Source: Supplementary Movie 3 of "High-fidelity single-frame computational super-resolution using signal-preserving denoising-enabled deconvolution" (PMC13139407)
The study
The authors develop 3Snet-CLID, a two-step processing method for single fluorescence images. A trained neural network first removes noise from the frame, then Richardson-Lucy deconvolution is applied to sharpen it. They test it on standard samples and on fixed and living cells, imaged on ordinary wide-field or spinning-disk (SD) confocal microscopes.

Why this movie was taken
It applies the method to two organelles at once in living, untreated U-2 OS cells. Green is TOM20-StayGold, marking the mitochondrial outer membrane; magenta is an mScarlet-type red label marking the endoplasmic reticulum (ER; the figure legend says mScarlet3-S2, the methods list Sec61-mScarlet-I). Left panel: the SD confocal image. Right panel: the same field and time after 3Snet-CLID processing. Each time point is computed from a single 2D frame. The printed clock runs from 0 to 459.08 s; about 500 distinct frames suggest roughly 0.9 s between them (inferred). Scale bar 5 µm.

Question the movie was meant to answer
How do the ER and mitochondria look and behave over time in a living cell, alone and relative to each other, and how do the two views compare?

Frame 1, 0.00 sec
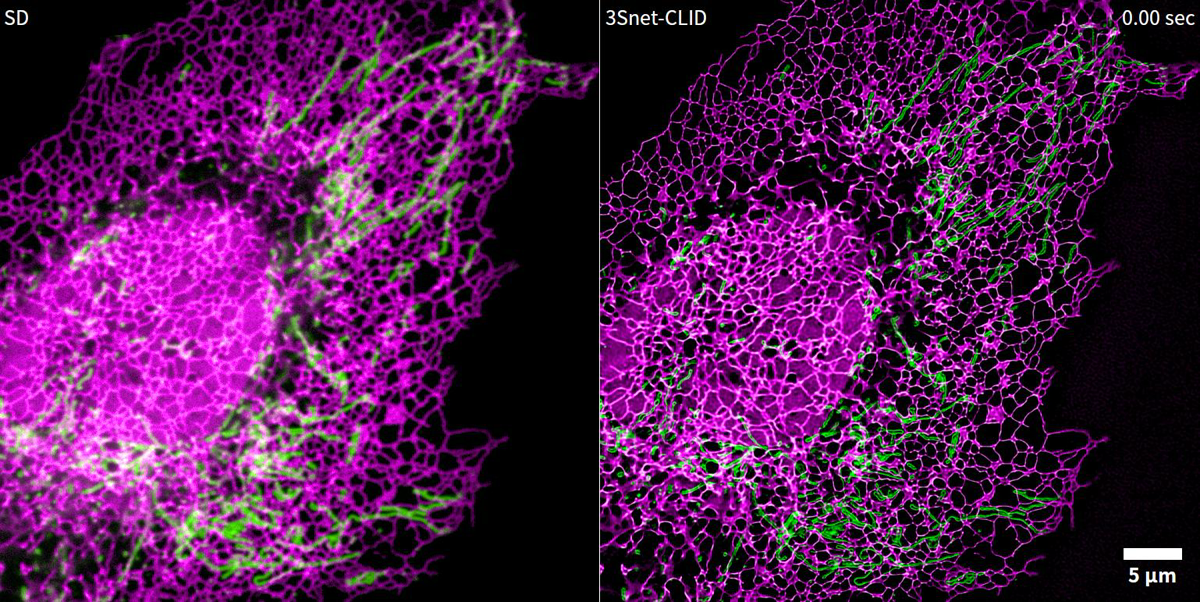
This flat U-2 OS cell holds two organelles that share its cytoplasm. The ER is one continuous membrane: the nuclear envelope joins peripheral tubules linked at three-way junctions, the network that makes lipids and proteins and stores calcium. In other work, reticulons and REEPs curve these tubules, atlastin fuses them, and microtubule motors pull out new ones. Mitochondria, outlined here by TOM20 in their outer membrane, travel on microtubules, divide and fuse; ER tubules touch them to exchange lipids and calcium and often mark division sites. The movie follows both for nearly eight minutes without treatment, so it probes ordinary remodelling.

At the start both look healthy. The ER meshes reach the cell margin as closed polygons, one of them already about 3 µm long near the right-hand margin, with one small dense patch a few micrometres inside the edge that is probably a sheet or tightly packed tubules. Over the nucleus, a tubule net overlies a diffuse glow, probably the nuclear envelope. Mitochondria are mostly separate rods and threads, aligned along the arm, probably on microtubules, and tangled below the nucleus. Few lie at the outermost rim, but short ones already sit inside the narrow corner protrusion. The processed view resolves many as paired edges, as expected for an outer-membrane marker. Overlap of the two labels shows proximity, not proven contact.

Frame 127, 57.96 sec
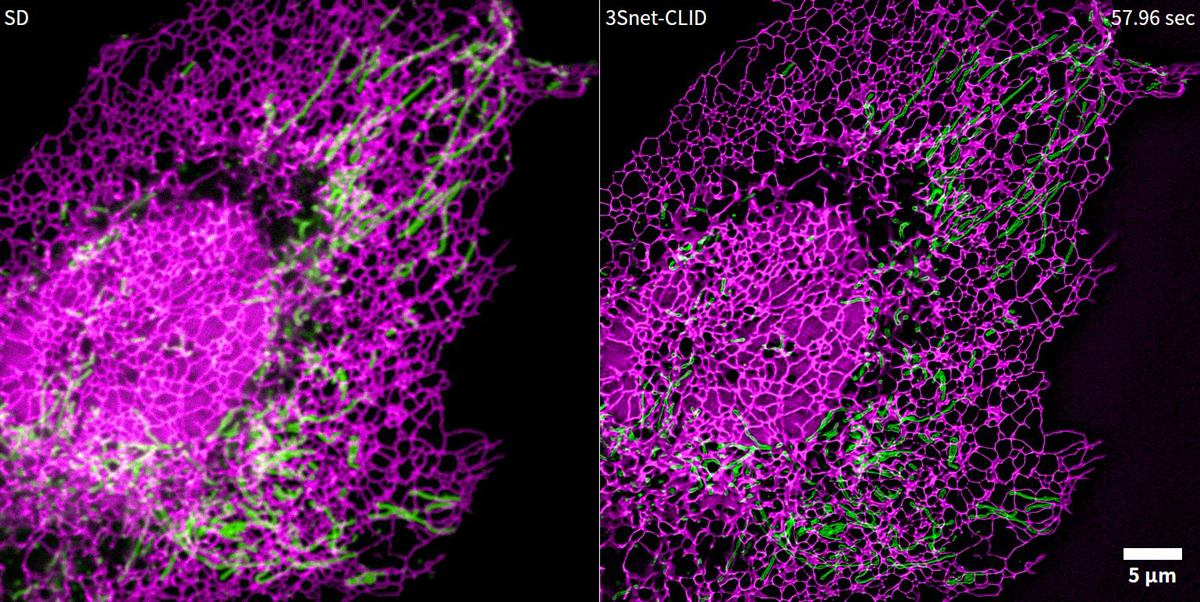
Mitochondria beside the nucleus are throwing out thin tubules and pulling them back, while the cell's outline barely moves. From about 9 s one tubule extends from the nuclear edge at roughly 0.3 µm/s and by 29 s stretches about 8 µm, tapering over the nucleus. Its outer 4 µm then disappears within 3 s, leaving a stub of about 2.5 µm at 58 s. A second reaches about 5 µm over the lower nuclear edge by 36 s and shortens by 52 s. This fits dynamic tubulation, in which the motor KIF5B rapidly extends tubules along microtubules before they retract (PMC7478960), though no motor or track is labelled here. In the cleft beside the nucleus a long thread gives way to short, curled profiles, by fission or by bending out of the single focal plane. Mitochondria in the arm stay aligned and shift mainly lengthwise, and the short ones in the protrusion hold their place.

The peripheral ER stays connected while many of its polygons change shape, probably through sliding junctions, tubule growth and fusion. The dense patch near the edge opens a few small pores but persists, as a fenestrated sheet would. Near the right-hand margin a large mesh shrinks from about 4 to 2.7 µm² by 58 s as a tubule comes to lie across it.

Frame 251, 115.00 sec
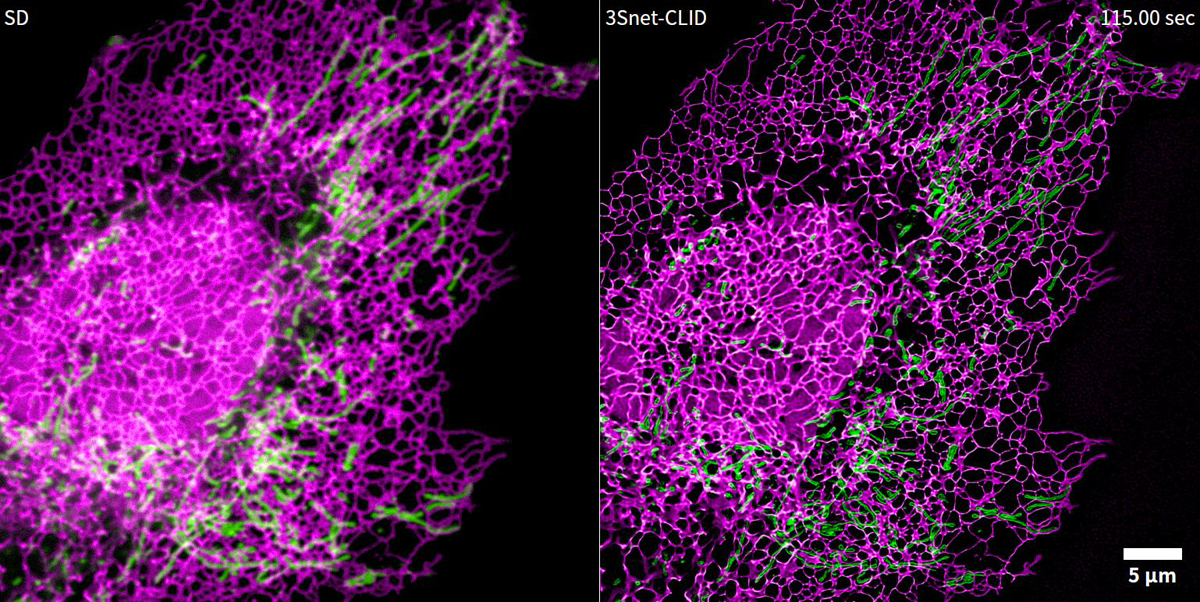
A mitochondrion above the nucleus is growing a side branch. It is compact and looped until about 90 s; the loop then opens, and a branch lengthens to nearly 3 µm by 115 s, fastest after about 104 s. A motor pulling it along a microtubule would explain this, though uncoiling of the loop may supply part of the length. At the nuclear edge another tubule lengthens by about 2 µm from 67 to 74 s, holds until about 78 s and draws back by 86 s. It stays continuous with its base throughout, so this is extension and retraction rather than fission, the same behaviour as in the first half-minute. A small branched mitochondrion overlapping the nucleus barely moves, so it is probably tethered or confined against the envelope. In the narrow protrusion the resident mitochondria shift by less than about a micrometre.

The ER opens up near the right-hand margin. The mesh that had shrunk loses its crossing tubule by about 84 s and widens from 2.7 to 5.7 µm² by 97 s, becoming about 3 µm across. Just below it, neighbouring meshes merge into a second opening of nearly 4 µm² by 116 s. Both rims stay continuous, so the network has lost or shifted bridging tubules rather than broken apart; an organelle pushing tubules aside is also possible.

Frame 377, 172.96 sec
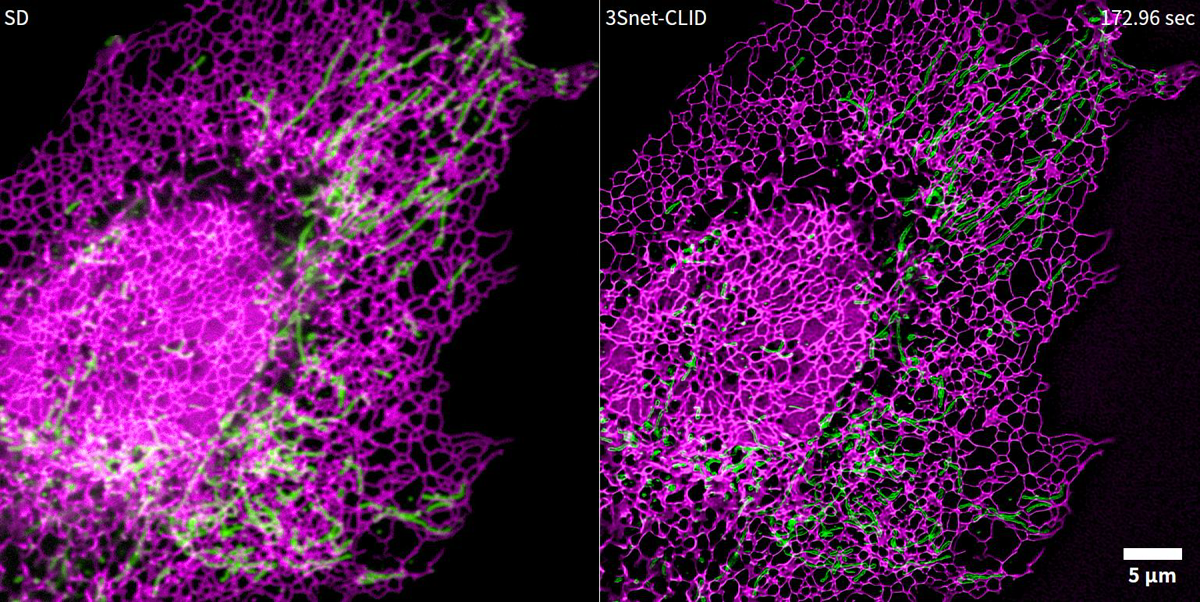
The ER keeps one large opening near the right-hand margin while closing the one beside it. The upper opening holds about 4.9 µm² but goes from rounded to taller and narrower, about 2.3 by 3.1 µm, as surrounding junctions shift. The lower one shrinks from about 4.2 µm² at 129 s to 1.3–1.6 µm² by 173 s, subdivided into ordinary meshes. In other cells, new tubules split meshes while membrane tension slides junctions and closes loops (PMC11494354), so openings can last or vanish by the balance of the two; an obstacle inside the persistent one remains possible.

In the cleft beside the nucleus, a curved mitochondrion comes into clear view by about 125 s, straightens by 134 s, and remains a rod along the nuclear edge. Its persistence favours a real repositioning, perhaps along a microtubule, though it could have tilted into focus. Mitochondria in the arm keep their alignment, and one long thread has its leading end bent into the mouth of the narrow protrusion, where it waits just short of the residents. The mitochondrion above the nucleus keeps its new side branch, which carries a small bud from about 125 s. The branched one over the nucleus still hardly moves, supporting confinement there.

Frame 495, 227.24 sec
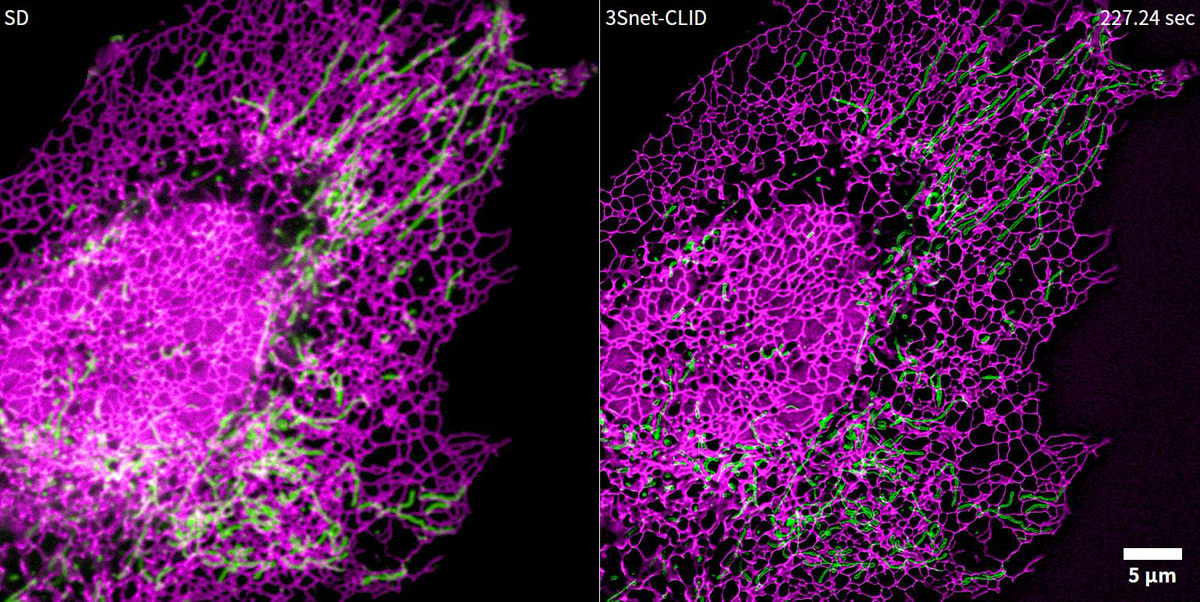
A long mitochondrion from the arm is now entering the narrow protrusion. Its leading end advances about 2 µm through the neck between 173 and 227 s, mostly after about 195 s, stopping just short of the resident cluster, as expected for transport along a microtubule bundle. A second thread starts climbing along the cell margin toward the same corner by about 218 s. Elsewhere in the arm, mitochondria form longer, more separated parallel threads. One with a hooked end narrows by 227 s exactly where ER tubules cross it; in other work ER contacts mark division sites (PMC3654481).

Mitochondria beside the nucleus rearrange quickly while the outline and nucleus hold still. The rod in the cleft is intact at about 182 s but gone by 186 s, leaving only short profiles. Division or tilting out of the focal plane could each explain this. By about 209 s a thin, straight TOM20-positive thread lies against the nuclear rim, and it lengthens through 227 s, probably running along the envelope. Whether it is the same mitochondrion is unclear. The branched one over the nucleus flexes without leaving.

The ER opening near the margin persists at about 5 µm², and a small TOM20-positive dot appears inside it by about 200 s, perhaps a mitochondrial fragment or vesicle, so the opening is not empty.

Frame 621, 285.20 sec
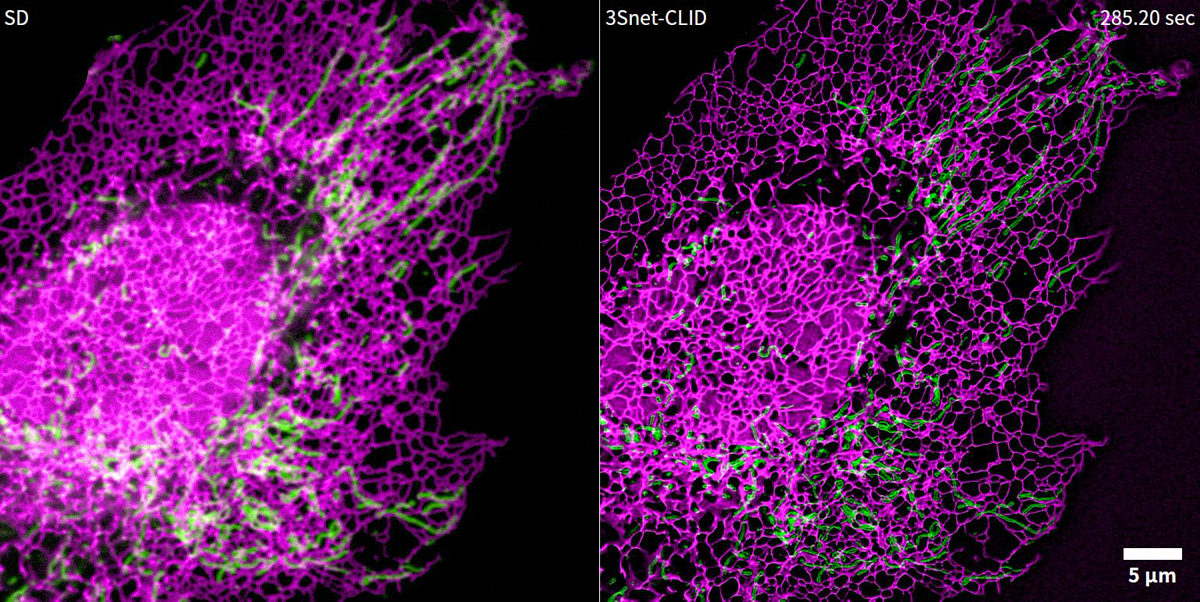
A mitochondrion on the outer side of the arm divides at a place where ER tubules cross it. The constriction seen at 227 s becomes a clean gap at about 228 s, with ER strands running through it. The hooked end is left as a separate short rod in the same focal plane, and the stub on the other side shrinks back into the neighbouring threads by about 251 s. That is strong evidence for fission, and fits ER-marked division known from other work (PMC3654481), although Drp1 is not labelled. In the protrusion, the entering mitochondrion nearly reaches the residents at about 255 s, then draws back by less than a micrometre.

Beside the nucleus, the rim thread parts from a short neighbour at its upper end by 237 s and draws down by about 1.7 µm in all, through sliding, contraction or defocus. In the cleft, short mitochondria keep reorienting; from about 255 s one reaches over the nuclear edge, bending by 285 s. The one over the nucleus curls into a hook without leaving, while the branched one above it barely shifts.

The ER thickens into a small dense patch at the base of the arm from about 246 s, filled in by 285 s, probably a small sheet. The older patch near the edge meanwhile begins to open into meshes. Near the marginal opening, a mitochondrion pivots from upright to oblique by about 255 s.

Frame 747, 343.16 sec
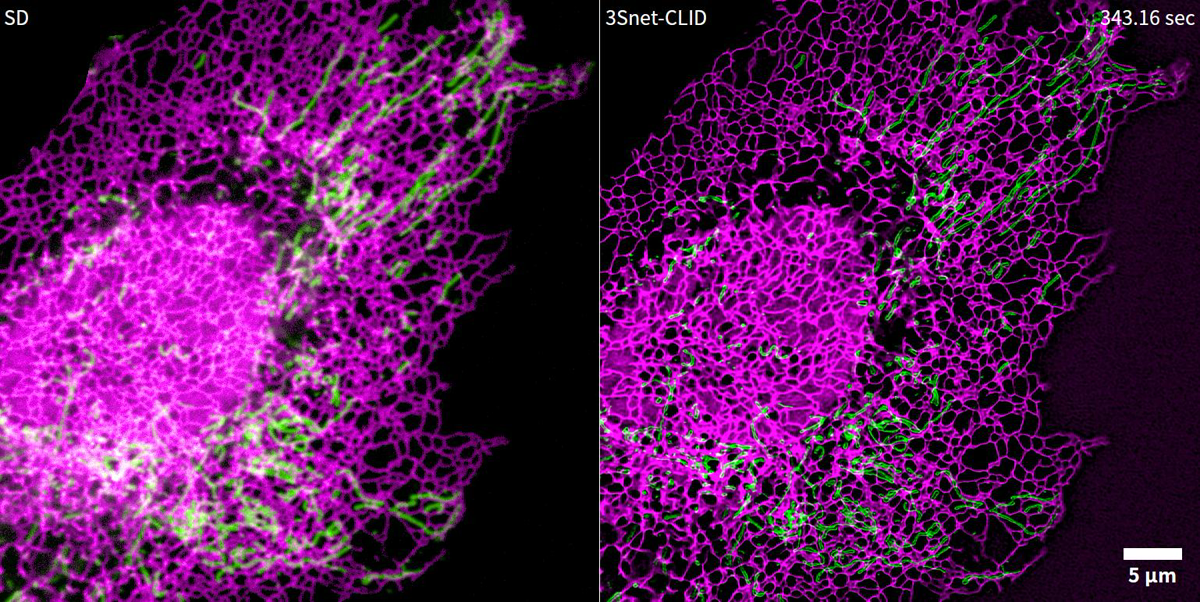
The ER adds a new tubule across its marginal opening. The opening is still about 6 µm² at 335 s; at about 339 s a tubule sprouts from one side, and within a second or two it spans some 3 µm and joins the opposite rim. That leaves two meshes of about 3 and 2.4 µm². Growth this fast suggests pulling by a microtubule motor followed by membrane fusion, as ER tubules do in other cells (PMC11494354), though neither motor nor atlastin is labelled. The TOM20-positive dot is left in one of the halves. At the base of the arm the dense ER patch persists and elongates, and a fine ER tubule now spans the concave corner beneath the protrusion by about 297 s. The old patch near the edge is largely broken up by meshes by about 331 s.

In the cleft, a thin mitochondrion reaches over the nuclear edge at about 294 s and is gone by 304 s, another brief extension. From about 314 s an upright mitochondrion persists there and bends at its upper end. The rod on the nuclear rim shortens and fades by 343 s, through movement or defocus.

In the protrusion, the entering mitochondrion advances again and from about 330 s forms a nearly continuous line with the residents. End-to-end fusion or simple alignment would look alike. The protrusion's tip has drawn back by roughly 0.7 µm since about 230 s.

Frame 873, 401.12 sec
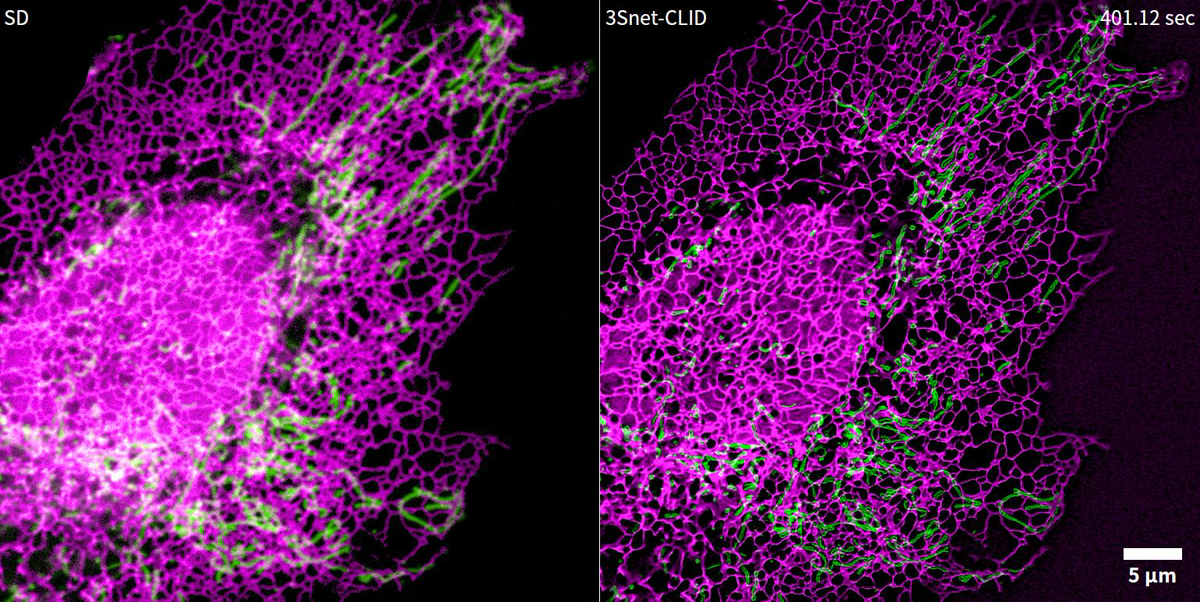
Mitochondria beside the nucleus are regrouping while the protrusion gains more of them. In the cleft, the scattered short profiles give way from about 372 s to longer, more closely aligned rods, forming an upright bundle along the nuclear edge by 401 s. Convergence on shared microtubules is likely; end-to-end fusion or tilting into the focal plane could also lengthen them. Just below, ER tubules outline an increasingly distinct pocket that is nearly free of both labels, perhaps an unlabelled organelle or simply an open mesh. In the protrusion, a second thread bends in from the cell margin alongside the first, and the TOM20-covered area inside rises from about 1.6 to 2.1 µm² by 391 s, so mitochondria are still being delivered there as the tip slowly withdraws. Near the lower-right corner, two mitochondrial strands draw together until, at about 391 s, their ends meet and close a loop, by fusion or by overlap.

The ER keeps its two halves of the former marginal opening, so the new cross-tubule is a lasting connection; by 401 s the outer half has shrunk to about 1.5 µm² as its junctions shift. The dense patch at the base of the arm stretches into a narrower band with small holes but persists, like a fenestrated sheet. The curled mitochondrion over the nucleus flexes but stays, supporting confinement.

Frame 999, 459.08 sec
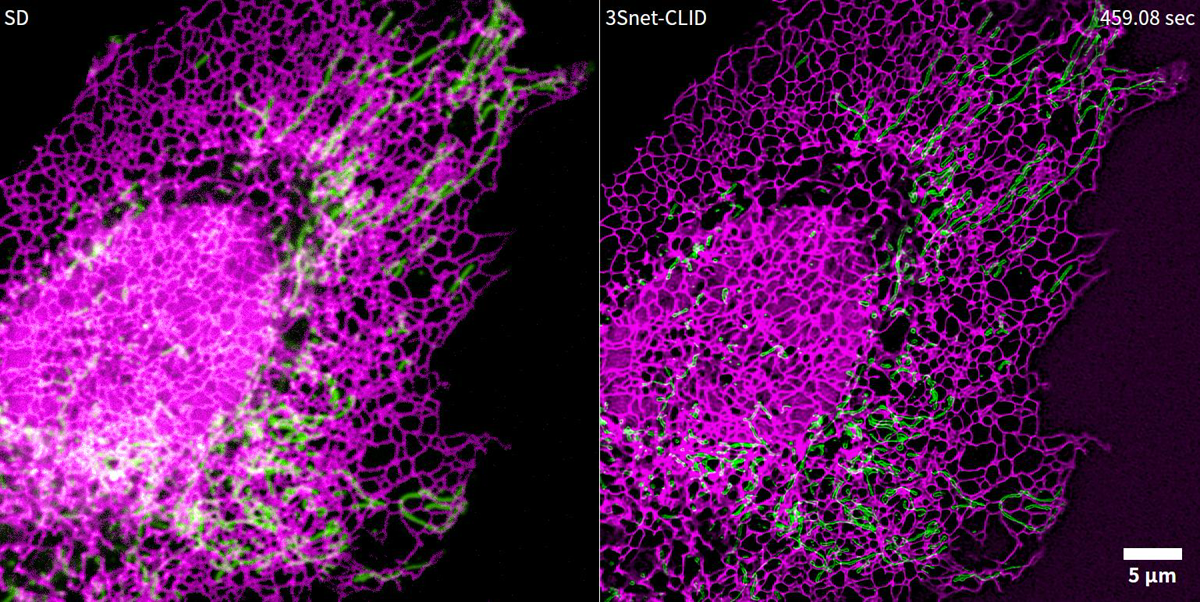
The cell ends the movie with both organelles still remodelling inside a nearly fixed outline. Beside the nucleus, the mitochondrial bundle holds together and, by about 430 to 440 s, reads as one smooth, gently curved thread about 7 µm long reaching the top of the dark pocket. Shared microtubule guidance explains that; end-to-end fusion is possible but unproven. The pocket changes shape but persists, so it is more than a fleeting mesh, though its contents remain unknown.

Near the right-hand margin, one half of the divided ER opening grows from about 3.2 µm² at 406 s to more than 5 µm² by 451 s as the tubule between the halves slides outward and the other half shrinks or merges with its neighbours. The network thus regains a large mesh without breaking, as sliding junctions under tension would allow. A TOM20-positive dot is again visible inside it.

The mitochondrion over the nucleus shortens its curl in place, and the branched one above the nucleus keeps its Y shape, so local confinement lasts. In the lower-right corner the mitochondrial loop stays closed with little change. In the narrow protrusion the two entered threads stay in place, and TOM20 coverage is steady at about 2.1 µm², so delivery has levelled off rather than reaching further toward the tip.

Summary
The ER and mitochondria share this cell's cytoplasm but remodel differently. The ER stays one connected network while its polygons keep changing. A large marginal mesh, present at 0 s, narrowed at 58 s, widened to 5.7 µm² by 97 s, was cut in two at about 339–340 s by a new tubule that crossed 3 µm within a second or two, and became a single large mesh again by about 440 s as that tubule slid aside. A dense patch near the edge lasted about four minutes, then opened into meshes; another formed at the base of the arm at about 246–285 s and persisted. Mitochondria beside the nucleus threw out thin tubules up to 8 µm long within 20 s and withdrew them, and one above the nucleus grew a lasting side branch by 115 s. One in the arm divided at about 228 s where ER tubules crossed it. Short mitochondria occupied the narrow protrusion from the start; a longer thread entered its neck by 227 s and a second by about 391 s. In the cleft, short profiles gave way to a bundle and then a 7 µm thread by about 440 s. The cell outline changed little apart from the protrusion.

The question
Partly. The movie clearly shows a polygonal ER that rewires while connected (97, 340 and 440 s) and mitochondria that are aligned in the arm, mobile beside the nucleus and confined over it. Their relation is clearest at one site, where a mitochondrion narrows at crossing ER tubules and splits there (218–228 s); elsewhere the organelles interweave, and a single plane cannot establish contact or one driving the other. Both views show the main rearrangements. Processing separates crowded tubules, renders many mitochondria as paired edges where SD shows filled bands, and shows the ER crossing at the division site more sharply. Without an independent reference, fine links remain unverified. Late ER lines look thicker and the processed background rises, so late thickening should not be read as biology.

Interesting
Mitochondria send thin tubules over the nucleus at about 0.3 µm/s, and the outer 4 µm of one vanishes within 3 s. This resembles KIF5B-driven dynamic tubulation (PMC7478960), perhaps probing for fusion partners or carrying mitochondrial DNA. Extension and withdrawal are certain, the motor a guess. Label microtubules and nucleoids, then deplete KIF5B.

The ER crosses a mitochondrion exactly where it divides, consistent with ER-marked division (PMC3654481). The split is nearly certain, the ER's causal role unproven from one event. Label Drp1 and count crossings at many divisions against chance.

The ER's marginal opening holds a small TOM20-positive dot from about 200 s, even after a tubule divides the opening. It could be a mitochondrial fragment, a mitochondria-derived vesicle or an autofluorescent body, and may or may not keep the mesh open, since the opening came first. Persistence is certain, identity unknown. Add inner-membrane and lysosome markers.

